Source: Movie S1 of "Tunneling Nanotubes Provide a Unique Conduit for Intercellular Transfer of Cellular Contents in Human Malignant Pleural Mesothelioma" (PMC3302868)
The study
The authors look for tunneling nanotubes (TnTs; defined in earlier work as long, thin, actin-based extensions that join cells and are not attached to the substratum) in human malignant pleural mesothelioma cell lines, patient cells and tumours. They test which culture conditions and drugs change TnT number and whether cell contents pass along them.

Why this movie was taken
It is part of the basic description of live cultures. MSTO-211H cells (human biphasic mesothelioma line) were grown in 6-well plates to partial confluence for 48 hours in RPMI with 2.5% serum and 50 mM glucose. Single panel, transmitted light (it looks like phase contrast; the method is not stated for this movie), with a round field of view. No fluorescent marker or drug is mentioned. The movie is in real time, not time-lapse, and the plate is moved during filming. No clock or scale bar is visible in the frames supplied; frame interval, magnification and medium pH are not stated for this movie.

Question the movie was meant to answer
What do thin extensions of these living cells look like, how are they placed relative to the cells and the dish surface, and how do they behave when the plate is moved?

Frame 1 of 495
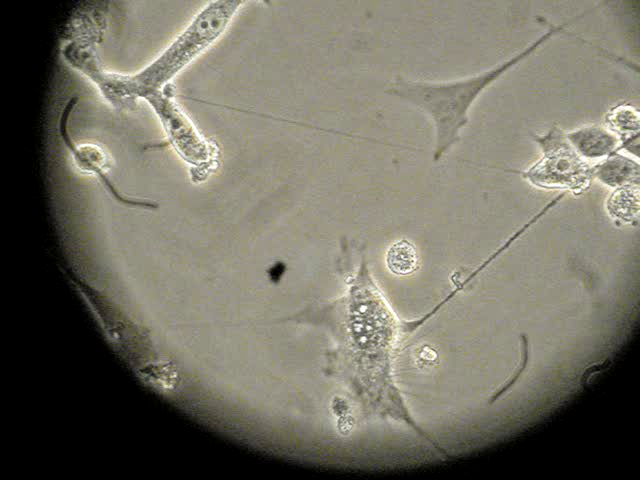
These are mesothelioma cells in sparse culture, anchored to the dish by adhesions and held in shape by their actin cytoskeleton. In earlier work, tunneling nanotubes were defined as thin actin-based bridges that join cells, hang free of the substratum and can carry cell contents. Moving the plate should help tell such bridges from attached processes: a suspended strand may sway or bow between its ends, whereas an adherent one should travel rigidly with the dish.

The line's biphasic character probably shows in the mix of spread, spindle-shaped cells and compact, clustered ones, with rounded cells that could be dividing, dying or loosely attached. A very thin, straight strand runs from the branched cell group across many cell widths to the cluster opposite. It passes the tip of a spread cell without an obvious bend, so it may be taut and lie above the dish, though one frame cannot prove this. The large vacuolated cell tapers into a thicker process that reaches the same cluster and carries a small bulge or attached fragment. Its short, fine side fibers are probably retraction fibers or filopodia. The dark curved rods, two of them meeting a rounded cell, could be out-of-focus extensions or debris. Without labels, neither actin content nor open-ended continuity can be judged.

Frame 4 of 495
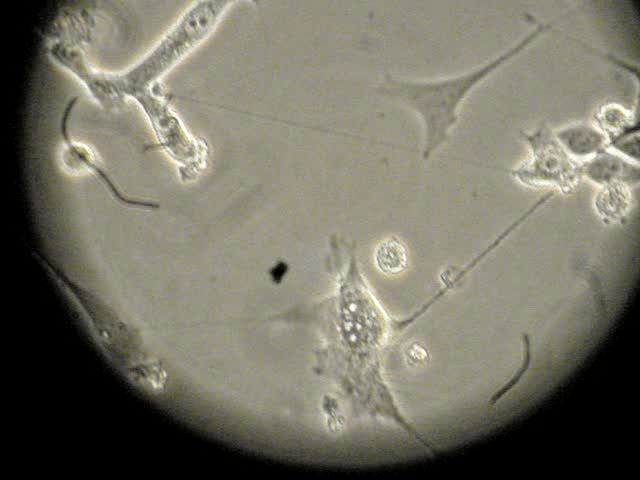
The cells did not visibly remodel. Spread cells, the cluster and the loosely rounded cells keep their spacing as the image shifts, as expected because adhesion and actin remodelling are slow compared with a few real-time frames.

Both cell-to-cell strands hold their connections. The thin one stays straight between the branched group and the cluster, and the bulge on the thicker process keeps its place, so nothing visibly travelled along it. This is not yet a test of suspension: the bright field's rim shifts roughly with the cells, so the camera may have moved rather than the plate. The fainter thin strand and fine side fibers probably reflect blur or focus, not retraction.

A correction to the first note: the dark curved rods, including the short one beside the branched group, stay put while the rounded cell slides beneath them, so they are dirt in the optics, not cell extensions.

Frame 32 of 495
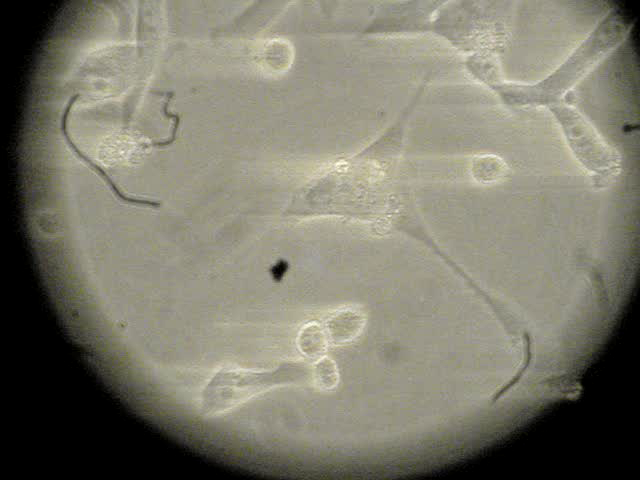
The mesothelioma cells hold their shape and contacts while the dish itself is moved. The branched group and its rounded neighbour cross the field together, keeping their spacing, so even the rounded cell is probably tethered to the dish or coated by slow-moving medium. The optical dirt and field rim stay put, so this time the plate moved and not the camera.

Before that sweep, both strands to the cluster stayed straight while the cells and the field rim drifted together. That drift again points to the camera, so it did not test the strands. The bulge kept its place on the thicker one, and the thin strand and fine side fibers sharpened again, so their earlier fading was not retraction. The larger movement has carried both strands out of view, so whether they hang free remains untested.

A granular spread cell has come into view, its long, tapering process apparently reaching the cell previously at the field's edge. That process has a broad base, more like an adherent cytoplasmic extension than a nanotube, though motion blur now hides fine strands.

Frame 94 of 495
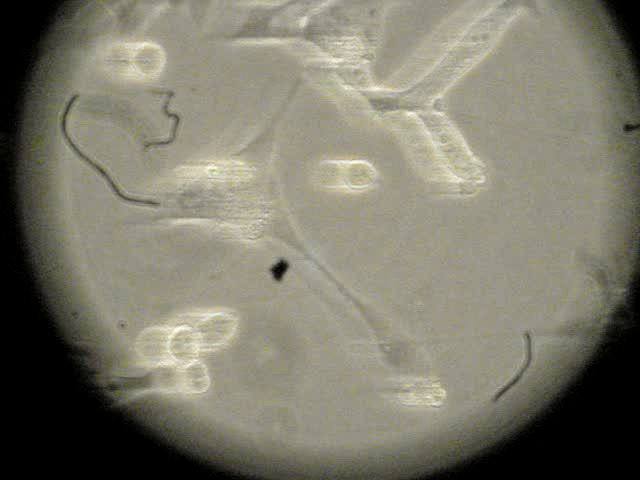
The mesothelioma cells and their bridges withstand repeated plate movements, and what is loosely held now sways while adherent cells do not. Just after the plate stops, the thin strand's middle shifts slightly to one side and back while the spread cell's tip beside it and both end cells stay put. The excursion is under one percent of its length. This is the first direct hint that it hangs free in the medium; in later work on mesothelioma cells, nanotubes were said to 'oscillate' when the plate moves, unlike adherent extensions (PMC4215694). It soon returns to a straight line, as a strand under tension would.

The rounded cell beside the vacuolated cell also rocks, by about a sixth of its diameter, so it is tethered but not spread. The fragment on the thicker bridge tips across it and back without moving along it, which suggests sloshing medium as the driving force. The thicker bridge itself stays straight.

The pauses also exposed more of the cluster: small angular cells, rough-surfaced rounded cells and a large, flat cell. The large cell's tapering process crosses that of the spread cell and ends in a small knob just beyond it. Both processes widen into their cell bodies, so they are probably adherent extensions. The granular cell's long process leads into a spindle-shaped cell, so it may belong partly to that neighbour. No cell visibly remodels.

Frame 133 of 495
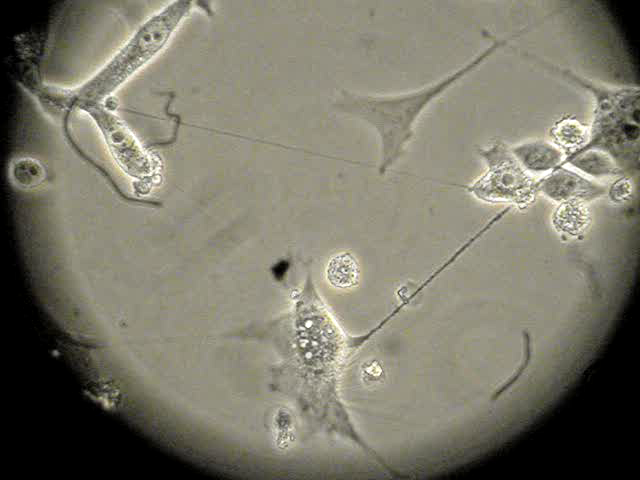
The cell-to-cell bridges survive another plate sweep, and this time they can be followed while the dish is still moving. As the cells smear slightly, the thin strand stays straight, and the thicker, diagonal one shows no obvious bow. This fits stiffness from tension, which actin-rich strands would probably carry, but adhesion to the dish would look the same. The thin strand also lies nearly along the direction of travel, and this sweep is slower than the last, so fluid drag would hardly bend it sideways.

A pause shows the granular cell clearly: a broad, spread body whose long process runs into the flared spindle-shaped part, with a separate refractile body at its far end. A third, faint strand, already just visible at the start, joins this flared end to the vacuolated cell's pointed side process.

Once settled, the thin strand starts beside a small round body at the branched group's junction, possibly a bleb or fragment, and reaches an angular cluster cell without bending at the spread cell's tip. The thicker strand keeps its bulge and roughly lines up with a dark process crossing the cluster, so it may reach the large flat cell beyond. The cells show no clear remodelling, and no cargo visibly moves.

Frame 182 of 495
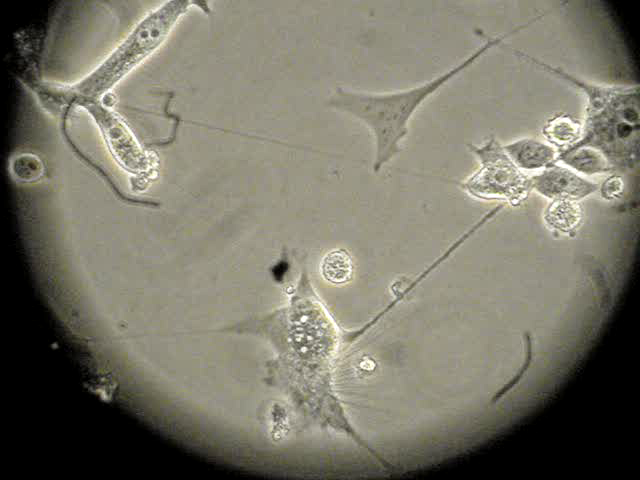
The thin and thick bridges now show optical evidence that they hang above the dish: they come into focus at a different level from the adherent cell parts. When the focus shifts, the thin strand disappears and the thicker one blurs with its bulge, while the spread cell's granular body sharpens, along with the vacuolated cell's fan of side fibers. As the focus partly returns, both bridges reappear with the same connections, so neither broke or retracted. Cells held between tall attachment points could keep such strands clear of the substratum by tension. The direction "above" is inferred from the flat cell lying on the dish, and contact at some points remains possible.

The side fibers focus closer to the spread cell's level than the bridges do, which supports retraction fibers. The third strand is clearest when the bridges are blurred, so it probably lies nearer the dish. The crossing processes of the spread and large flat cells also sharpen, favouring adherent extensions: the large cell's ends in a knob just past the crossing, while the spread cell's continues beyond as a fine line. Cell shapes otherwise stay the same.

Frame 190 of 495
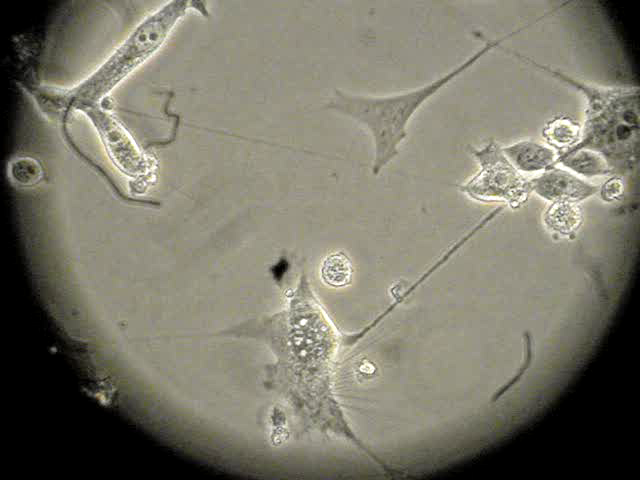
The bridges and cells are unchanged, and this short interval adds little about height. The cells and the field rim jump together and return, so the camera was probably knocked and the medium hardly moved. The whole field blurs at that moment. The thin strand fades, and the thicker bridge, side fibers, rounded cells and spread cell's granules soften with it, so its loss says nothing about where it lies.

Afterwards everything sharpens together, back to nearly the same focus as before. The thin strand returns along the same line from the branched group past the spread cell's tip, though its last stretch to the cluster is fainter. The thicker bridge stayed visible throughout, and its bulge did not move along it, so there is no sign of transport. The third strand is still faint at this intermediate focus. The cells show no remodelling.

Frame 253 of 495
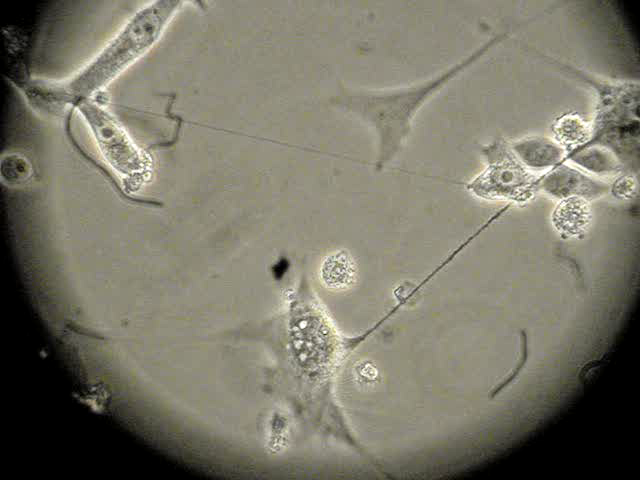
The two bridges appear to be suspended between raised parts of the cells, and the thicker one probably passes over the cluster rather than ending there. As the focus first drops toward the dish, the flat spread cell's granules, the crossing processes and the third strand sharpen, while the thin bridge disappears and the thicker one blurs. A further, very faint line then shows between the blebby lobe of the branched group and the vacuolated cell, probably a thread lying near the dish. The focus then rises past its earlier level and the order reverses: the thin bridge can be traced unbroken to the pointed corner of the angular cell, and the flat cell, side fibers and third strand fade.

The thicker bridge now leaves the sharp, cone-shaped shoulder of the vacuolated cell and continues straight as a dark line across the cluster to the large flat cell. This supports the earlier suggestion that it reaches that cell, although membrane continuity is unproven. It also runs unbroken past its "bulge", which looks angular and more like an attached fragment than a cargo swelling. No cargo moves, and the cells show no remodelling.

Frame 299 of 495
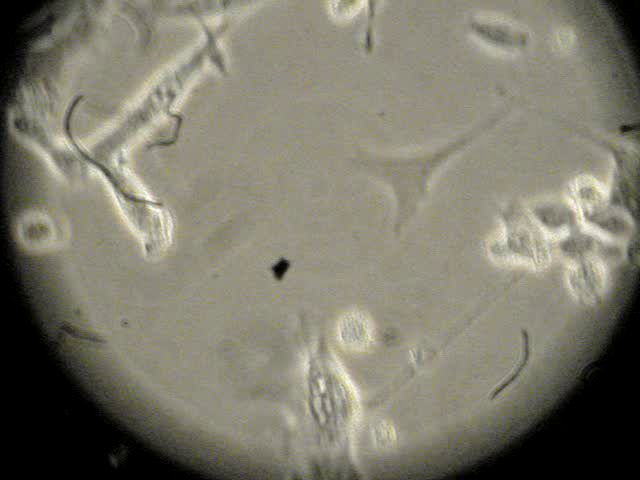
The bridges hold their length and position while the plate rests, then the thicker one moves with its cells when the dish is swept again. During the rest, the thin strand stays joined to the pointed corner of the angular cell, and the thicker one keeps its line over the cluster. The attached fragment stays in place, and no cargo or remodelling is visible.

This sweep runs mostly across the thin strand rather than along it, so fluid drag could now bow it sideways. Motion blur hides the strand at that moment, however, so its loss is neither breakage nor evidence about bending. The thicker bridge remains faintly traceable without an obvious bow, and its fragment moves as far as the cells at either end. That favours firm attachment of the fragment and a bridge under tension, probably with an actin core, although dish adhesion could also keep it straight; the earlier focus differences remain the stronger evidence for suspension. The rounded cells again keep their spacing from spread neighbours.

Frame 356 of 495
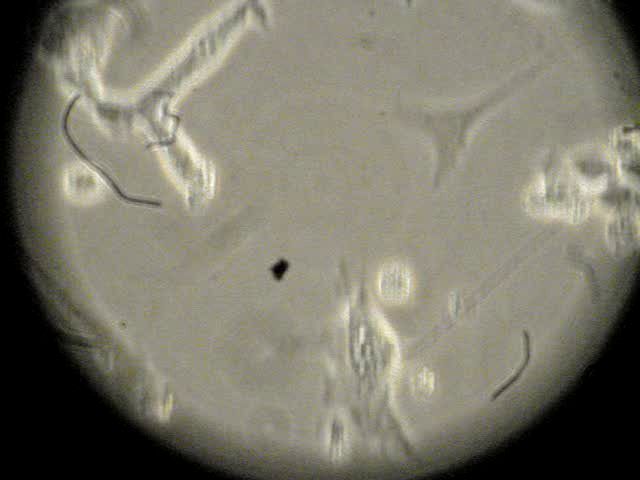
The thin bridge recovers intact and straight after the plate has swept back and forth mostly across its length. At two stops it runs from the small round body on the branched group, past the spread cell's tip, to the angular cluster cell; at the stop between them its start is out of view, but the rest keeps the same line. Fluid drag should push hardest on a suspended strand in this direction, so the cells probably keep it taut, likely through its actin core. It is already straight when it comes back into view, and any bowing during the sweeps is hidden by motion blur.

The stops also show that the branched group is the edge of a larger network of spread and spindle-shaped cells touching end to side, with rounded cells resting among them. Thus the thin bridge ties the angular cluster to a bigger cell community across open dish.

At the stop between, the thicker bridge was sharp and straight from the vacuolated cell's cone-shaped shoulder to the cluster. Its fragment sat at the same place along it, so there is still no sign of transport. The flared spindle-shaped end of the granular cell's process was soft at that focus while the refractile body attached to it was sharp, so that body is probably a taller cell or fragment.

No cell visibly remodelled.

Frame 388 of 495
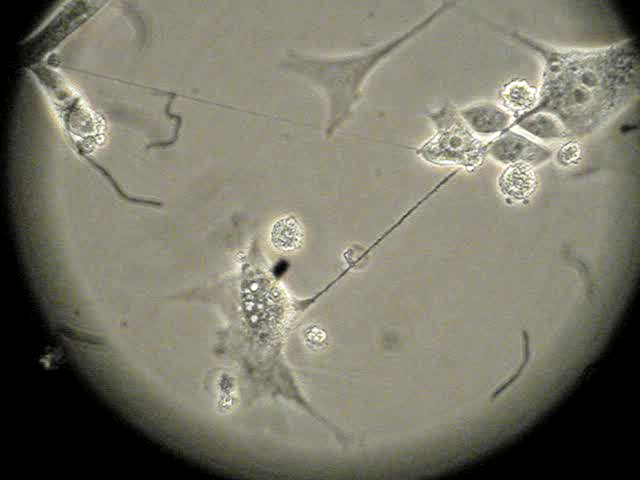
The cells keep both bridges through another plate sweep, and the loosely held parts again settle after the adherent ones. The plate travels away to both sides and back, nearly along the thin strand. In the first clear images its middle has moved by about half a percent of its length toward the spread cell, flattening its slight resting curve, and then drifts back while its ends stay fixed. The rounded cell beside the vacuolated cell rocks by about a tenth of its diameter over the same moments. This fits a strand held only at its ends and nudged by moving medium.

The thicker bridge runs without a clear bow from the vacuolated cell's cone-shaped shoulder to the cluster, consistent with tension and probably an actin-rich core. Beyond the angular cell, its line reappears as a dark line between the small cells and reaches the large flat cell. This supports passage across the cluster, though a cell border could contribute. Its fragment, a small thin-rimmed body, sits at the same place along the bridge, favouring attached material over moving cargo.

Before the sweep, the thin bridge and the third strand were visible together, so their height difference may be modest. The rod now seeming to extend from the branched group is optical dirt. No remodelling is visible.

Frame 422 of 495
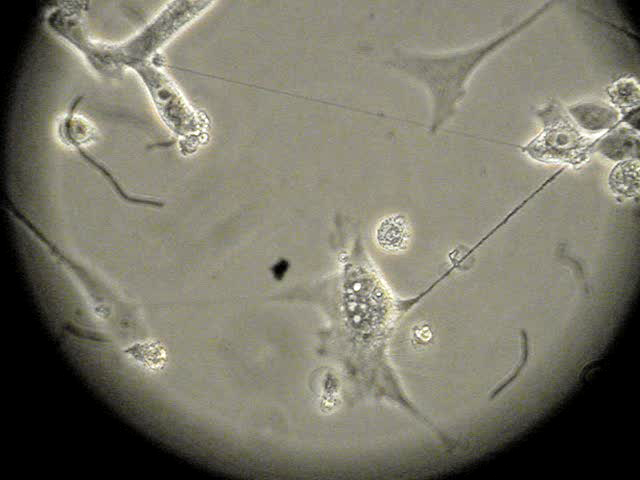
The thin bridge visibly sways, the clearest sign so far that it hangs free in the medium. A fast sweep away and back ends, and in the first sharp image the strand is bowed toward the vacuolated cell by about one percent of its length. It then swings back past its resting line, and the swing dies away over roughly ten to fifteen frames. Its two ends, the angular cell and the adherent spread cell whose tip it passes stay fixed meanwhile, so neither the whole dish nor the camera explains the movement. In later work on mesothelioma cells, nanotubes were likewise said to oscillate when the plate moves, unlike adherent extensions (PMC4215694).

The swing reverses several times after the plate has stopped, so the medium is probably sloshing and carrying the strand with it. The fragment flips from one side of the thicker bridge to the other and back, and the rounded cell beside the vacuolated cell rocks by up to a quarter of its diameter, so both are tethered loosely. The thicker bridge hardly bends, as expected for a shorter, stouter strand under tension.

Both bridges settle straight, the thin one still joining the small round body to the angular cell's pointed corner. The fragment returns to the same place along the bridge, so nothing has been transported. No cell remodels.

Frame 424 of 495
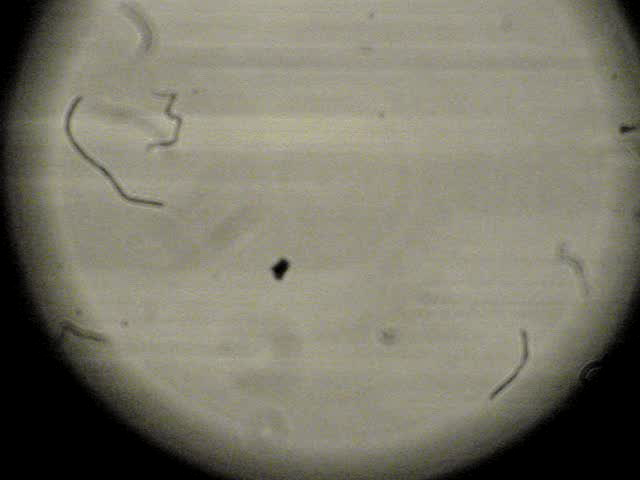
The mesothelioma cells and their bridges are hidden by a very fast plate sweep, so this interval shows no biological change. Within two real-time frames the cells smear into streaks, far too quickly and uniformly for detachment, retraction or death. The streaks run close to the thin bridge's direction and obliquely to the thicker one, so fluid drag should again load mainly the thicker bridge. Whether either one bows or breaks cannot be judged until the dish slows and the same cells return.

With the cells blurred away, the features that stay sharp and fixed must belong to the optics. The curved rod once seen crossing a rounded cell, and the crooked fiber whose end projected beside the branched group, are confirmed as dirt rather than cell extensions. A tiny dark speck that lay on the thin bridge just before the sweep also remains in place, so it should not be read as cargo within that bridge.

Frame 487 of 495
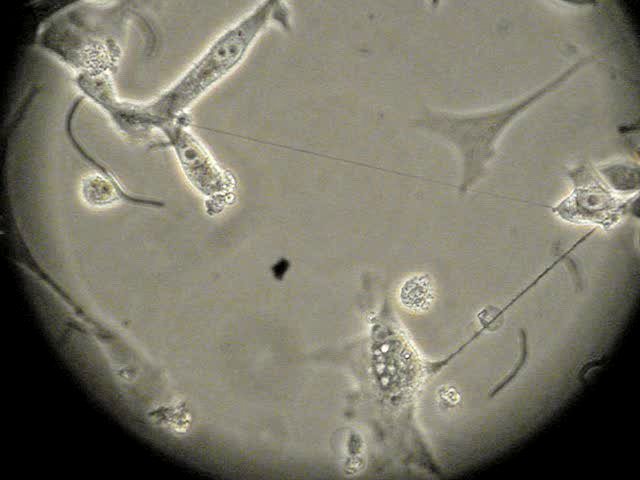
The mesothelioma cells come through the fast sweep with both bridges joined, and both now yield to the moving medium. In the first sharp images the thicker bridge is bowed very slightly, by under one percent of its visible length, to the same side as its fragment and the neighbouring rounded cell have been pushed; it is straight again a few frames later. The thin bridge swings to one side, then the other, and settles, while the angular cell, the spread cell and both attachment points stay fixed. Adherent strands should not move this way, so this supports suspension of both bridges, strongly for the thin one.

The fragment swings right across the thicker bridge and back with the sloshing medium but keeps its place along it. It therefore hangs from the outside rather than riding inside as cargo. The rounded cell rocks by up to a third of its diameter and a pair of small bodies below the vacuolated cell by a similar distance, so all are loosely tethered. The bridges recover at once, as elastic strands under tension would, probably borne by actin.

The plate then creeps, with pauses, mostly across the thin bridge, which stays straight because such slow motion exerts little drag. Both bridges are sharp while the flat spread cell and the third strand are soft, again placing the bridges nearer the level of the taller cells. No cell visibly remodels.

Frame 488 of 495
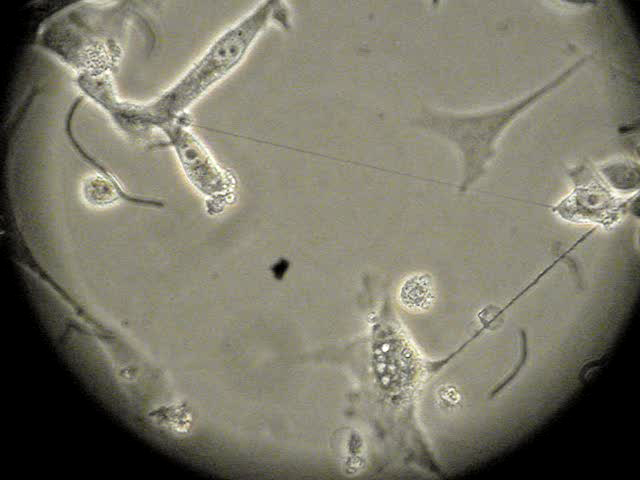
The mesothelioma cells and both bridges did not visibly change in this single real-time frame, which is far too short for adhesion or actin remodelling. The thin bridge still runs straight from the small round body on the branched group to the angular cell's pointed corner, and the thicker one keeps its line and its attached fragment, so there is no slackening or sign of transport.

The only difference is at the field's edge, where the long process leading into the spindle-shaped end looks slightly clearer. Its position is unchanged, so this is better explained by image quality than by growth of a new extension. The short, bent line crossing that process also stayed in place when the cells were blurred away by the fast sweep, so it is optical dirt and not a side branch of the cell. The granular body at the spindle's tip stays sharp while the spindle remains soft, again fitting a taller cell or fragment resting on or against it.

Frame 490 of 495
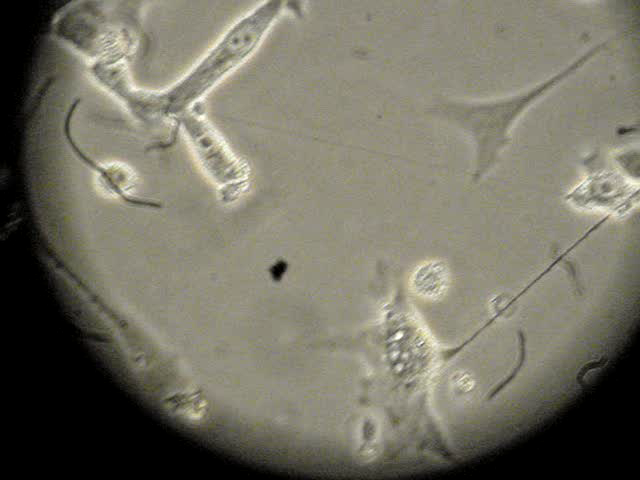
The mesothelioma cells and both bridges are mechanically unchanged, and this small shift does not test them. The field's rim shifts with the cells while the dirt stays fixed, so the camera probably moved rather than the plate, and little or no fluid drag would have acted on the strands.

The shift smears detail almost parallel to the thicker bridge, which therefore stays crisp and straight from the vacuolated cell's cone-shaped shoulder to the cluster. The thin bridge lies across the smear, so its fading to a faint central stretch is not retraction or breakage; that stretch still follows its old line. The spindle-shaped end slides along relative to the fixed bent line of dirt that had crossed it, and the granular body at its tip shows streaks in the same direction, so neither has remodelled.

The attached fragment keeps its place along the thicker bridge, so there is still no sign of transport. The crooked fiber emerging beside the branched group is the optical dirt already identified, not a new extension.

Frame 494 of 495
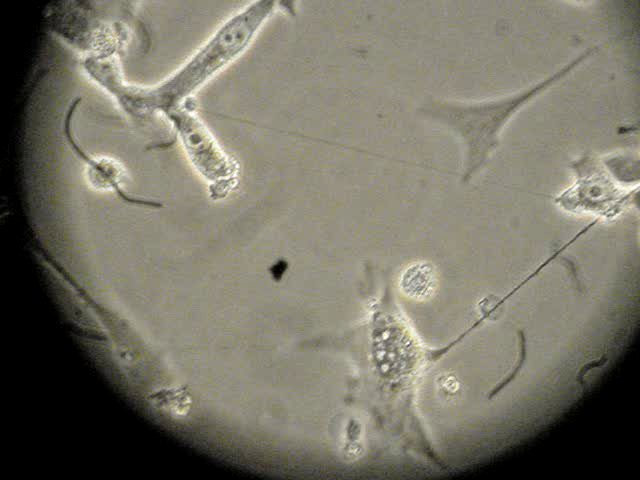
The mesothelioma cells end the sequence with both bridges still joined and taut. The thin strand first returns crisp from the small round body to the angular cell's pointed corner, confirming that its fading in the last note was blur and not breakage. One more small shift follows, in which the field rim also moves and the whole cell picture turns by about one degree. Camera movement therefore explains at least part of it, and it is not a clean test of the bridges. The thicker bridge stays traceable without an evident bow.

The rounded cells, bridge ends and attached fragment keep their arrangement through this turn. The fragment keeps its place along the bridge, so no transport is visible. The third strand and the flat spread cell are slightly clearer as the thin bridge softens again, probably a small focus change that fits their lower position.

The earlier swaying after fast sweeps and the focus differences together make suspension of the thin bridge likely, and the thicker one probable. Tension carried by actin is likely, but actin content and open continuity between cells remain untested here.

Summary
Mesothelioma cells, anchored to the dish mostly by slow-changing adhesions, maintain long, straight connections that are probably kept taut by tension in an actin core. From frame 1, a thin strand joins the branched cell group to an angular cluster cell, and a thicker one leaves the vacuolated cell's raised shoulder toward the same cluster. Repeated plate sweeps (around frames 32, 57, 94, 113, 299–356, 371–379, 398–403 and 424) blurred or hid the cells, but both bridges were joined each time the same cells returned. Just after the fast sweeps along the thin strand (frames 38–46, 68–74, 382, 404–416, 430–440) it swayed from side to side and settled, while adherent cells stayed fixed. A loosely held rounded cell and a fragment on the thicker bridge rocked too, so sloshing medium is the likely cause. Focus changes at frames 139–253 placed both bridges near the level of taller cells, and the flat spread cell, side fibers and a third strand nearer the dish. By frame 494 both connections remained, with no visible remodelling and no cargo moving along them. This fits the scale of a short real-time sequence; crawling and nanotube formation usually take minutes or longer. The frame interval is unstated, so only frame numbers can be given.

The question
The movie answers this largely. It clearly shows long, thin, straight extensions spanning several cell widths between cells (frames 1, 133, 487), beside broad-based processes that are probably adherent. Two kinds of evidence place the bridges above the dish. They focus at a different level from the flat cell (frames 155, 212, 253, 487), and the thin one sways after the plate is moved: its middle bows by about one percent of its length at frame 404, swings back by 409, and swings again at 430–440, with its ends and the neighbouring spread cell still. The thicker bridge bows much less, only just measurably at frames 430–431. In later work on mesothelioma cells, such oscillation on moving the plate was used to set nanotubes apart from adherent extensions (PMC4215694). Both bridges recover without lasting slack or breakage. Contact with the dish at some points remains possible, bending during the sweeps is mostly hidden by blur, and actin content, open continuity and transport cannot be judged.

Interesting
First, the thicker bridge seems to cross the cluster and reach the large flat cell (frames 133, 253, 388), so cells might connect past nearer neighbours. Confidence is moderate, because cell borders could add to the line. Membrane labelling in differently dyed cells with confocal stacks would trace it; dye transfer would test continuity.

Second, a thin-rimmed fragment keeps its place along the thicker bridge through every sweep but flips from one side to the other and back after fast ones (frames 404–413, 431–445). It therefore hangs from the outside rather than riding inside, perhaps as a vesicle or cell remnant; confidence is high that it did not travel along the bridge, low on identity. Membrane and annexin V staining with longer time-lapse would help.

Third, the cell bearing the thicker bridge contains many bright inclusions, which could be lipid droplets or fluid-filled vacuoles, perhaps related to high glucose or stress. Any link to bridge formation is a guess from one cell. Lipid dye, dextran uptake and bridge counts across glucose levels would test it.

